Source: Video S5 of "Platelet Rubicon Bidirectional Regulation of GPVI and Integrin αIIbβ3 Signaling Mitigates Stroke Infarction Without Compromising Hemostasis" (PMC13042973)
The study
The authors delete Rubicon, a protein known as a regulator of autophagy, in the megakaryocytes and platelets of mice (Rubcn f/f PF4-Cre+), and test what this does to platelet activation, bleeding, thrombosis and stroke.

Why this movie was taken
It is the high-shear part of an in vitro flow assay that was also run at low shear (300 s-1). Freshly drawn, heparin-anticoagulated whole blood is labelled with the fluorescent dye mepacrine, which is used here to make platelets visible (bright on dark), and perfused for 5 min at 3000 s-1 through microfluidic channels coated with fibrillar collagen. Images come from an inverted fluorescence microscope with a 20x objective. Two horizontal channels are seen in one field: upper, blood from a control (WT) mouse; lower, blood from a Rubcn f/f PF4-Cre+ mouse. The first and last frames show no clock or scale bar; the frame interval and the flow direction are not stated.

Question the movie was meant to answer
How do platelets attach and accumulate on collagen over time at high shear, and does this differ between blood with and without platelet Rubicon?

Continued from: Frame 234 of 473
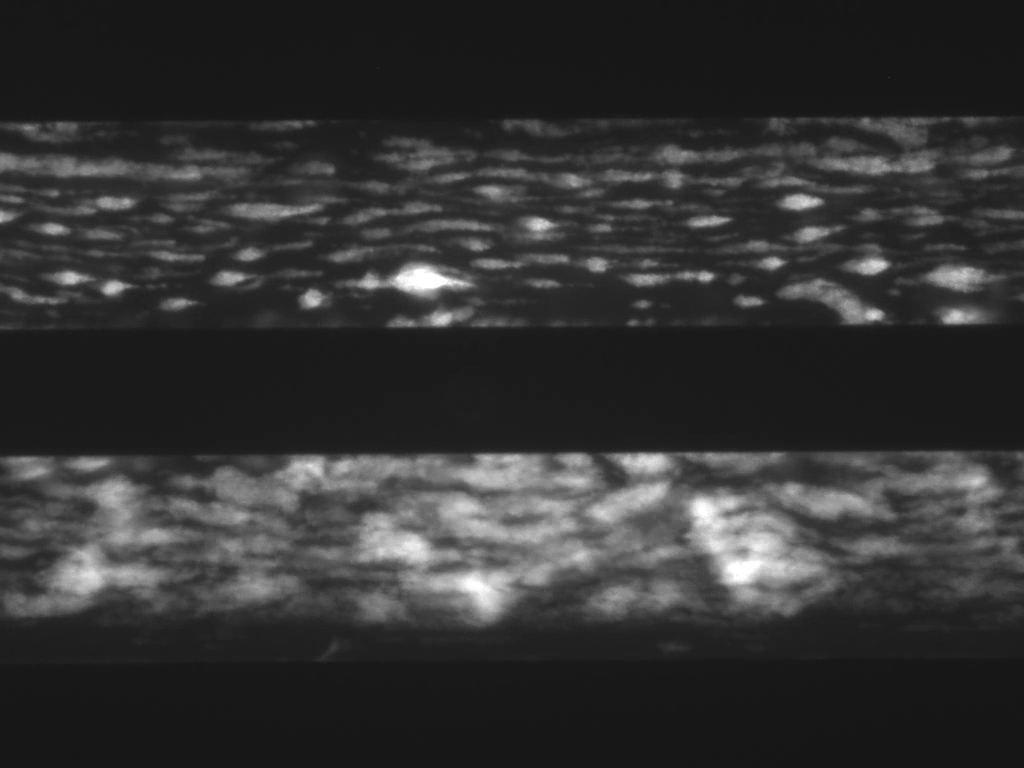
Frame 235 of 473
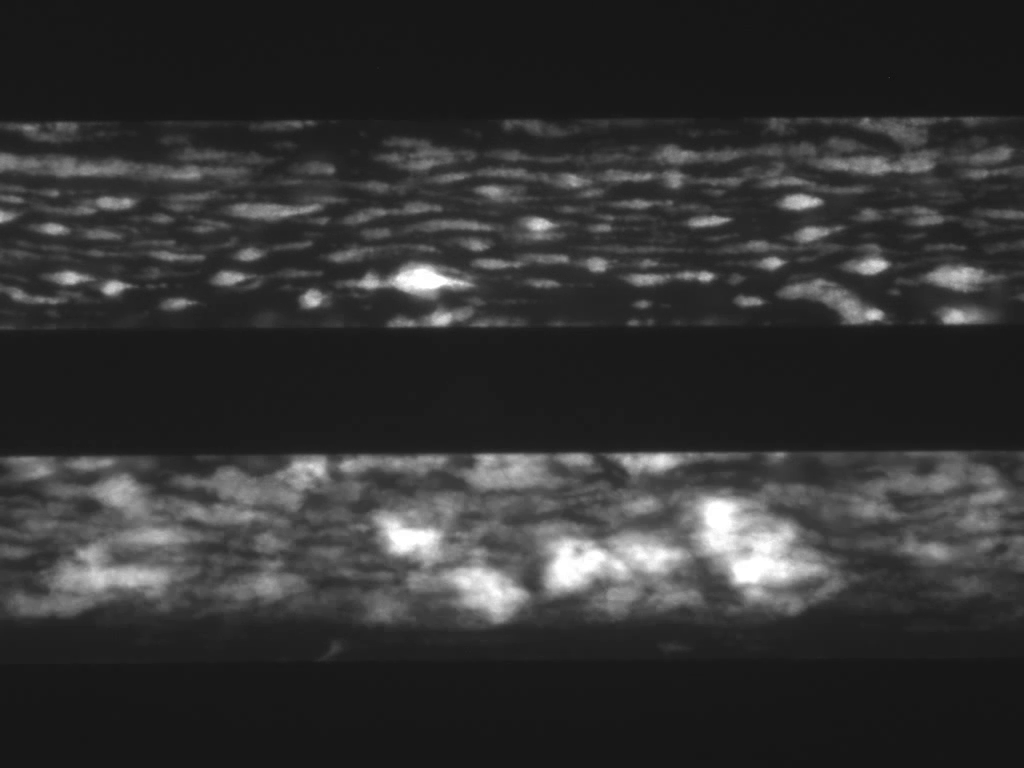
The failure of the Rubicon-deficient sheet has spread upstream, and within one frame interval it breaks apart mid-channel. The broad rows upstream of the wedge, including an oblique strand, give way to several dense, mepacrine-bright clumps separated by dimmer floor. One clump now sits just upstream of the wedge with an abrupt upstream edge, and the wedge itself brightens and shifts slightly downstream. Losing upstream support, or being pulled by the moving block, probably overloaded the neighbouring anchorage. Drag then packed the freed platelets together, still joined by αIIbβ3. Brightening this fast fits piling up better than new capture, although some platelets may also have washed away.

Fine, flow-aligned streaks show in the uncovered floor, strengthening the idea that a basal layer stays on collagen while upper layers shear off.

Control aggregates do not change, so a focus or exposure shift across the field is unlikely. Greater bulk and drag still compete with weaker Rubicon-dependent cohesion as the explanation.

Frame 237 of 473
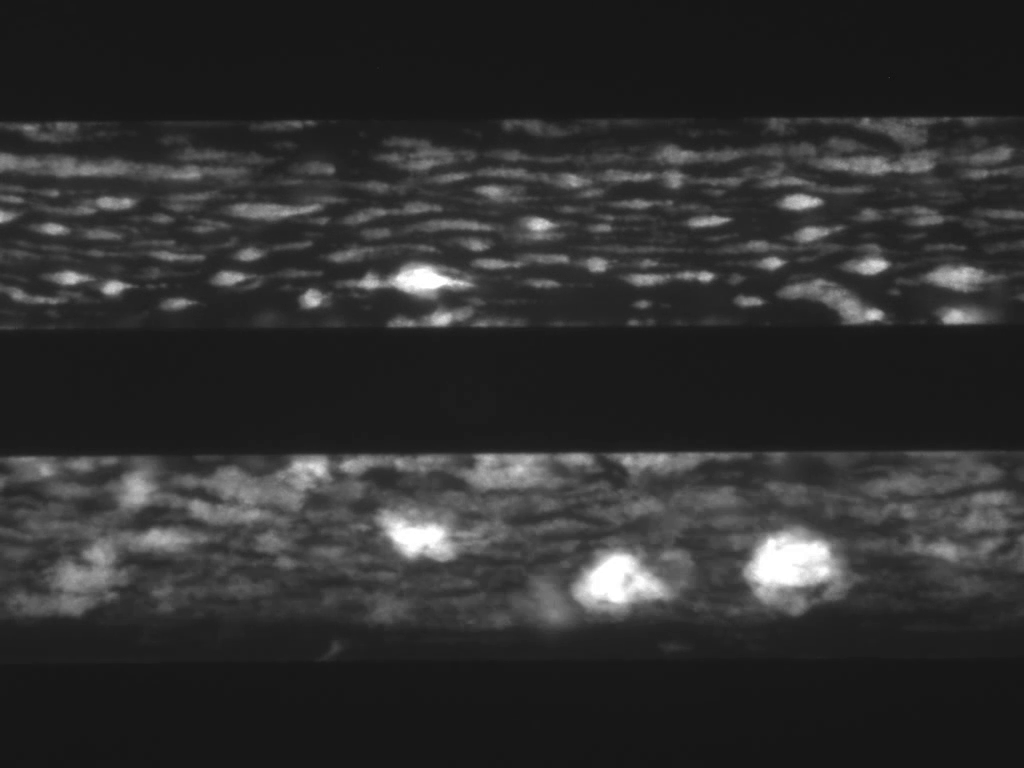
The Rubicon-deficient sheet is condensing into a few compact masses, which still drag downstream over a thinner platelet layer. The wedge loses its sharp, oblique edge, with its part farthest from the bare strip drawing in or folding over, and becomes a rounded, very bright mass farther downstream. Just upstream, several clumps give way in one frame interval to a single dense clump flanked by dim, blurred remnants. Such fast rounding probably reflects drag rolling up a poorly anchored but still cohesive mass, with actomyosin contraction perhaps tightening it. The channel loses about a fifth of its mepacrine signal in two frames, so many platelets have probably washed away, although the brightest masses are too bright to measure fully.

The exposed floor shows flow-aligned, mepacrine-positive streaks over a wider area, supporting a break between platelet layers rather than from collagen. Farther upstream, rows thin and a small clump edges downstream, so loosening is spreading beyond the original tear.

Control aggregates stay unchanged, but probably under much weaker flow. The failure here is clear; whether it reflects missing Rubicon, greater bulk or unequal drag is not.

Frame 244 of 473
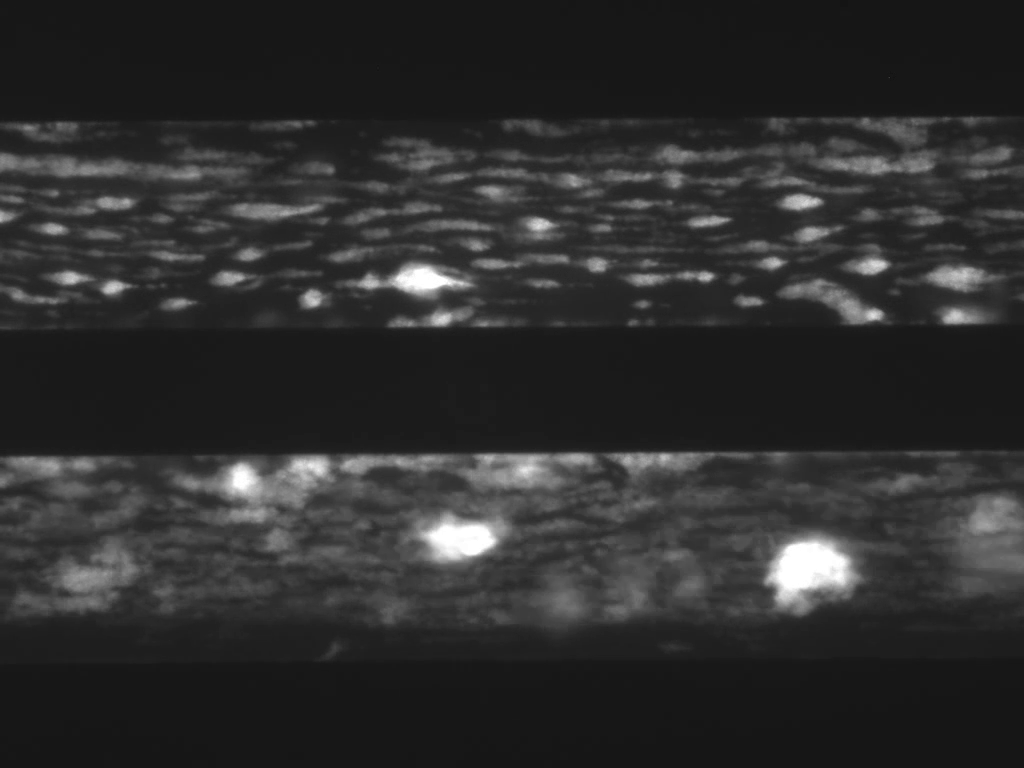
The Rubicon-deficient aggregates now go from sliding to embolising. The middle compact mass creeps downstream, shrinks over about three frames as drag probably peels platelets from it, then disappears within one frame interval. It leaves dim, mepacrine-positive floor, as expected if its last anchorage failed above a surviving basal layer. A hazy bright patch appears at the same moment near the downstream end, perhaps part of this mass or other loosened platelets, but the link cannot be traced.

The masses on either side stay bound but slide downstream and become more compact, probably because αIIbβ3 cohesion outlasts their anchorage. Farther upstream, a clump apparently jumps downstream in one frame interval and re-lodges near the wall opposite the bare strip, while surrounding rows thin. My earlier view of mostly relocation therefore no longer holds.

Control aggregates remain almost unchanged, but they face much slower blood, so their persistence does not show that control platelets would have held under the same drag.

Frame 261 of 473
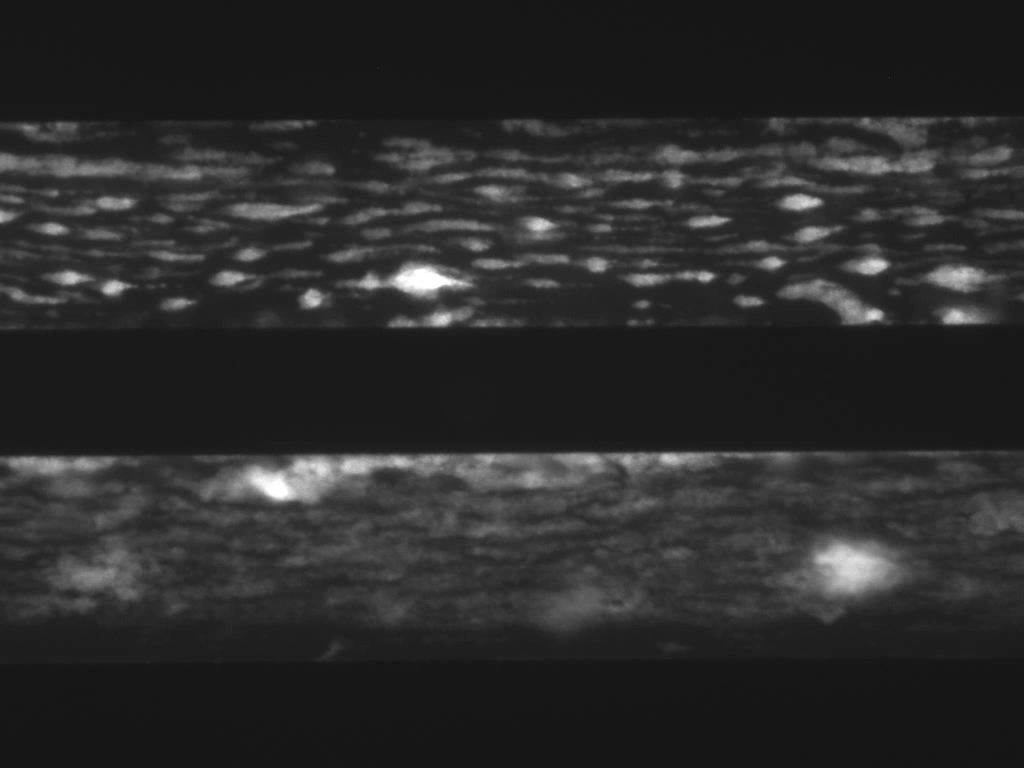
The Rubicon-deficient channel continues to shed its platelet masses, while the thin layer on collagen remains. Soon after the previous frame, the mass upstream in mid-channel, which had been creeping downstream, goes within one frame interval apart from a brief dim remnant. Most of the hazy patch near the downstream end also clears, as expected if it was loosened platelets leaving.

The last large mass creeps downstream by well under a hundredth of the channel width per frame and is drawn into a teardrop with a downstream tip. From about frame 256 it speeds up several-fold, then loses about a quarter of its signal and blurs, probably tearing as it moves. The re-lodged clump by the opposite wall speeds up over the same frames and elongates. Two distant masses accelerating together suggest rising drag rather than two independent anchorage failures.

Control blood changes at the same time. A single free cell there slows from about a sixth of the channel width per frame to a crawl at frames 253–257, so control flow has nearly stopped. Flow might have been diverted from one channel to the other if they share a pump, which is a guess. Control aggregates stay in place without the drag that is removing Rubicon-deficient ones.

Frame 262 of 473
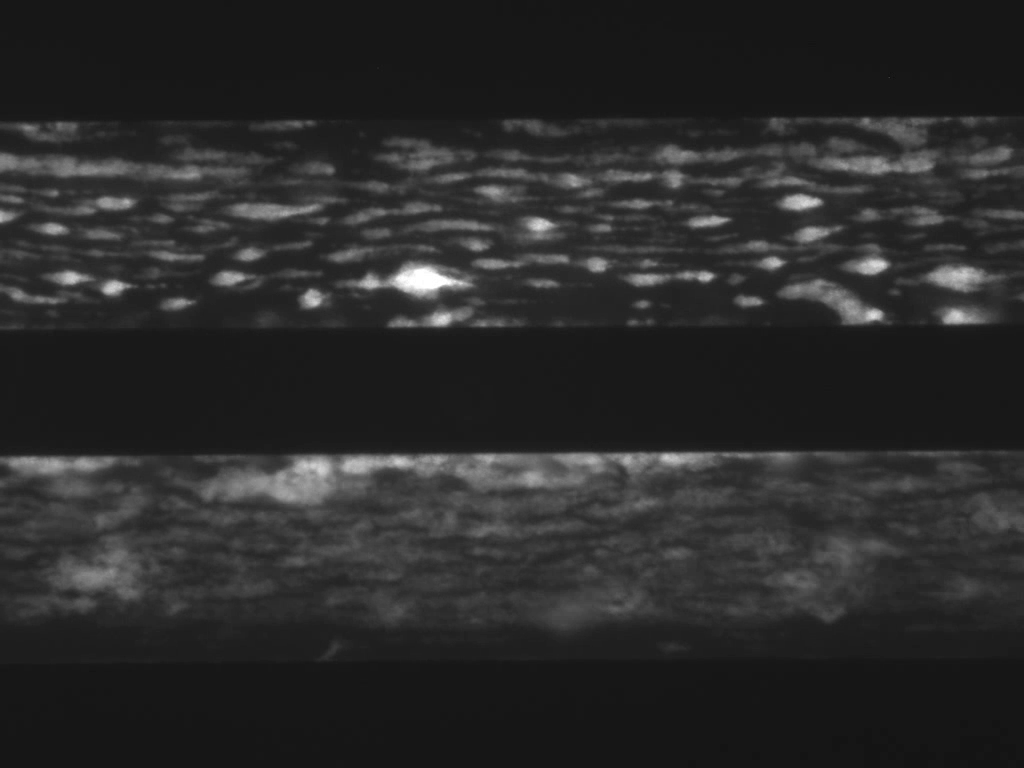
The Rubicon-deficient channel loses its last two prominent platelet masses within one frame interval. The large downstream mass disappears, and the bright core of the re-lodged clump near the wall opposite the bare strip goes too, leaving only a dim patch of its neighbours. Both had been sliding faster and faster over the preceding few frames, so their last anchorage probably gave way and they embolised. They were far apart and in different flow lanes, so a collision is unlikely. A rise of flow in this channel explains the shared acceleration and simultaneous loss better than chance.

The mepacrine-positive floor beneath them survives, including a small pointed deposit beside the lost mass, which again suggests a break between platelet layers rather than from collagen.

Control aggregates stay unchanged, so this is not a field-wide imaging change. Because control blood has just slowed almost to a standstill, however, control platelets are not being tested by the same drag, and the loss cannot be attributed to missing Rubicon.

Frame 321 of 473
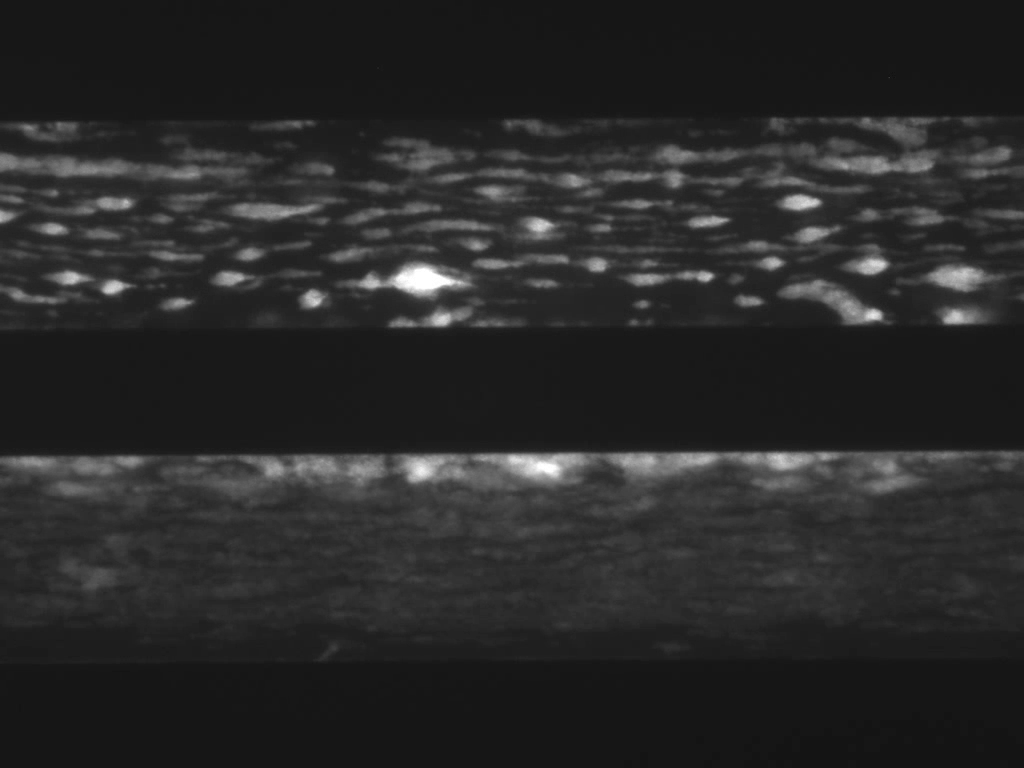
The Rubicon-deficient channel now splits into two zones: its floor layer gradually fades, while platelets build up along the wall opposite the bare strip. The remnant of the re-lodged clump and other hazy patches shrink early, probably as loosely held platelets wash off. The mid-channel streaks then lose mepacrine signal slowly and evenly. Bleaching is an unlikely cause, because control deposits under the same light hardly fade; continued thinning or dense-granule release remain possible, so the fading alone does not show detachment. Late in the interval, one compact bright focus appears at the wall, followed by another upstream. Renewed capture, or packing of platelets already there, could explain them. Near a side wall flow is slower, so lower drag probably lets aggregates survive there.

Control deposits stay fixed because blood there has almost stopped. Single mepacrine-bright cells drift downstream between the spindles by less than about a two-hundredth of the channel width per frame, so the image is live but supplies almost no platelets and almost no drag. My earlier use of control as a measure of stability was therefore not valid.

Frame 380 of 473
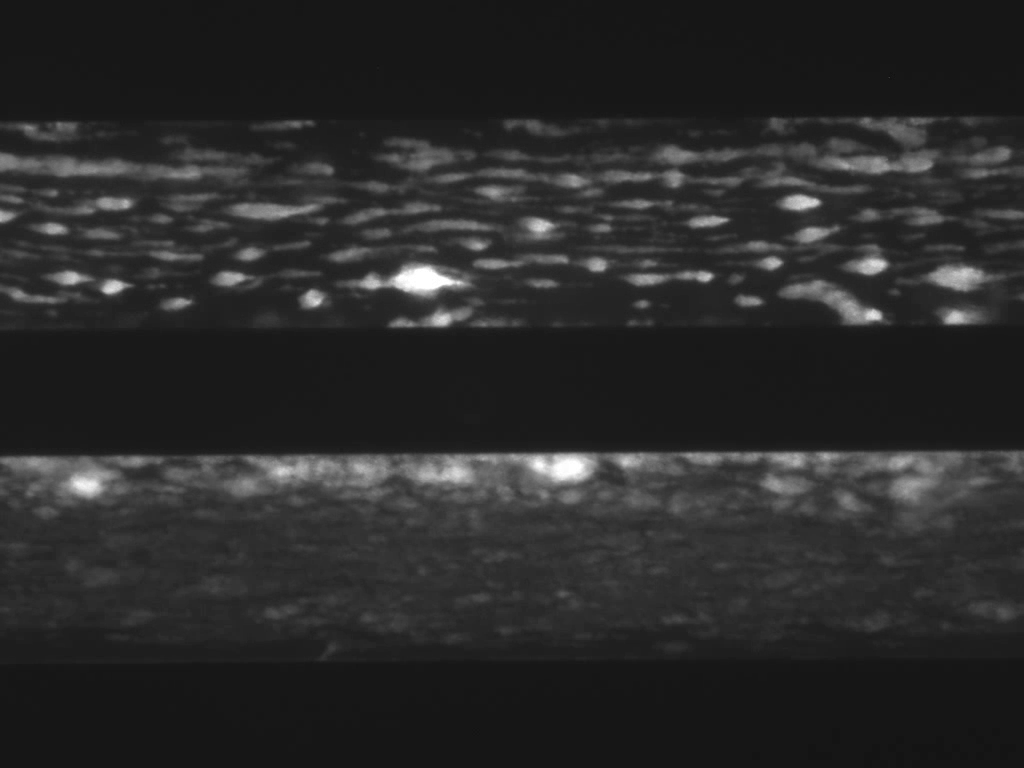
The Rubicon-deficient surface is capturing platelets again, and the wall-side aggregates repeat the cycle of growth, compaction and failure on a smaller scale. Near the downstream end, one aggregate brightens, tightens into a compact mass as it slides slightly downstream, then quickly gives way to a diffuse patch. Its core was probably lost to the flow, although loosening or lifting out of focus is possible. Slower flow near the wall therefore gives less protection than I suggested. The mid-wall aggregate rounds up, brightens and creeps downstream but still holds, while another bright focus forms late, far upstream.

Across the floor, small mepacrine-bright patches replace the even, fading streaks, including some on the formerly bare strip. New platelets are probably binding the remaining platelet layer or exposed collagen, so the earlier fading did not mean a spent surface. Many patches creep slowly downstream as they brighten, and a few are already lost, so they are only loosely held and blood is still flowing here.

Control blood remains nearly at rest, with single cells still drifting slowly past unchanged spindles, so control offers no comparison for this phase.

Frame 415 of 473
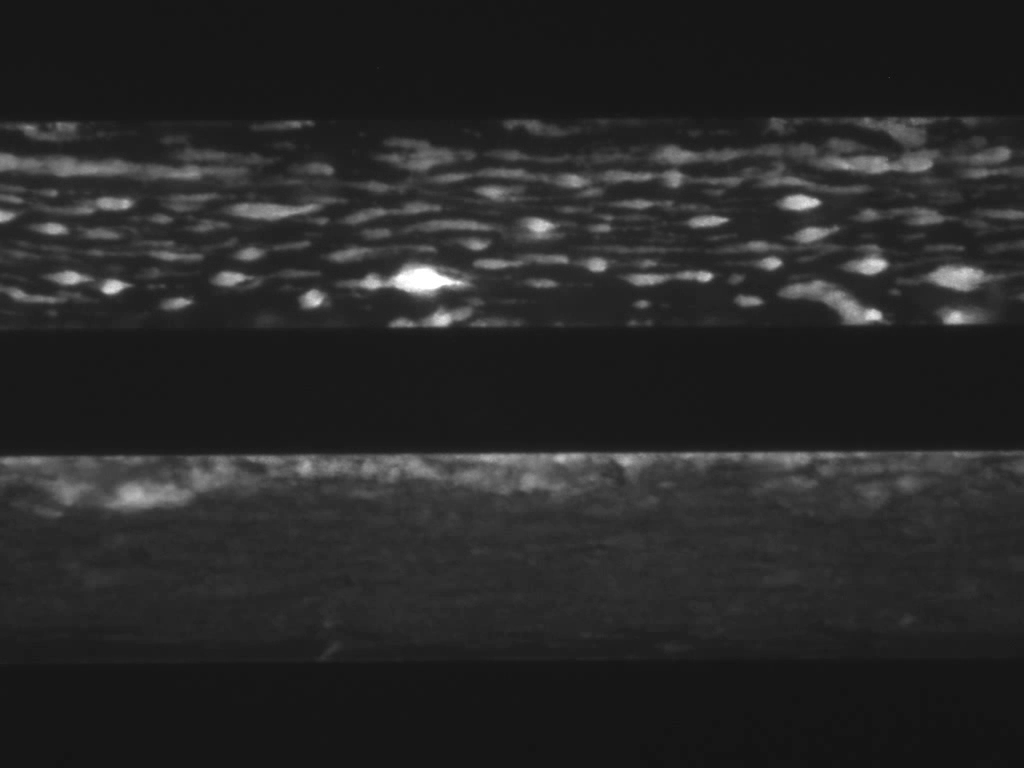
The Rubicon-deficient surface fails to keep most of its late gains. The compact mid-wall aggregate edges downstream and is gone within about five frames, so its anchorage gave way and it probably embolised; a blurred streak seen for one frame farther downstream may be it passing. The small floor patches keep creeping downstream and then vanish one after another, most of them by about frame 405, leaving a dim, nearly even mepacrine signal. Sliding followed by sudden loss fits platelets held mainly by reversible GPIb–von Willebrand factor bonds, or by αIIbβ3 bridges too weak for this drag, better than spreading or dye loss. Hazy clusters near the downstream end shrink more gradually. My earlier sign of a renewed capture-competent surface therefore needs limiting: that capture was transient.

The far-upstream wall aggregate behaves differently. It creeps downstream, lengthens into an irregular tongue and bulges away from the wall, while the wall beside it dims. Its platelets probably slide as a cohesive but loosely anchored group, showing that flow continues here.

Control deposits do not change while their blood stays almost still, so the late comparison remains uninformative.

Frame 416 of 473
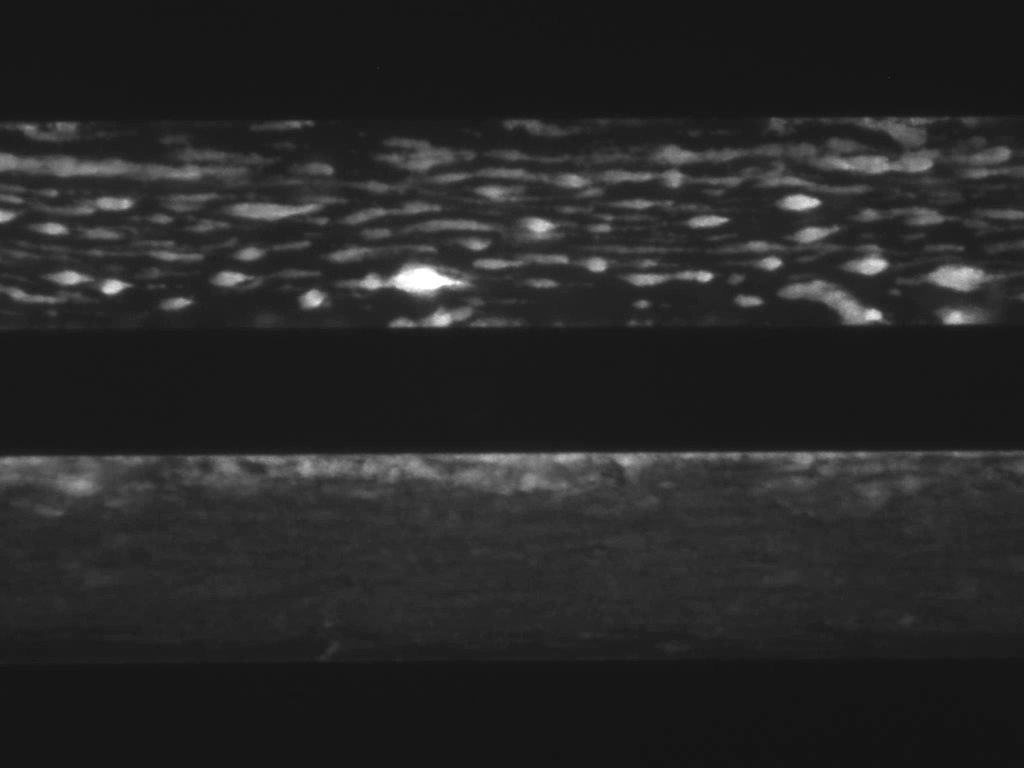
The far-upstream wall aggregate in the Rubicon-deficient channel has now failed. Its tongue, which had bulged away from the wall, disappears within one frame interval, leaving only dim mepacrine signal on the floor where it lay. Having already slid as a loosely anchored group, it probably lost its last hold once it projected into faster flow, where drag is higher, and was carried off. No clump of matching brightness appears farther downstream, which favours embolisation over re-lodging, although break-up into small pieces would also be untraceable.

The failure is local. A hazy cluster just upstream remains, slightly brighter and shifted a little downstream, perhaps loosening next or rearranging after its neighbour left. The platelet link that joined the tongue to the wall is thinner, while the rest of the wall-side band and the floor hold. A channel-wide flow surge is therefore less likely here than failure of this one anchorage. Control deposits remain identical, so this loss cannot be compared between genotypes.

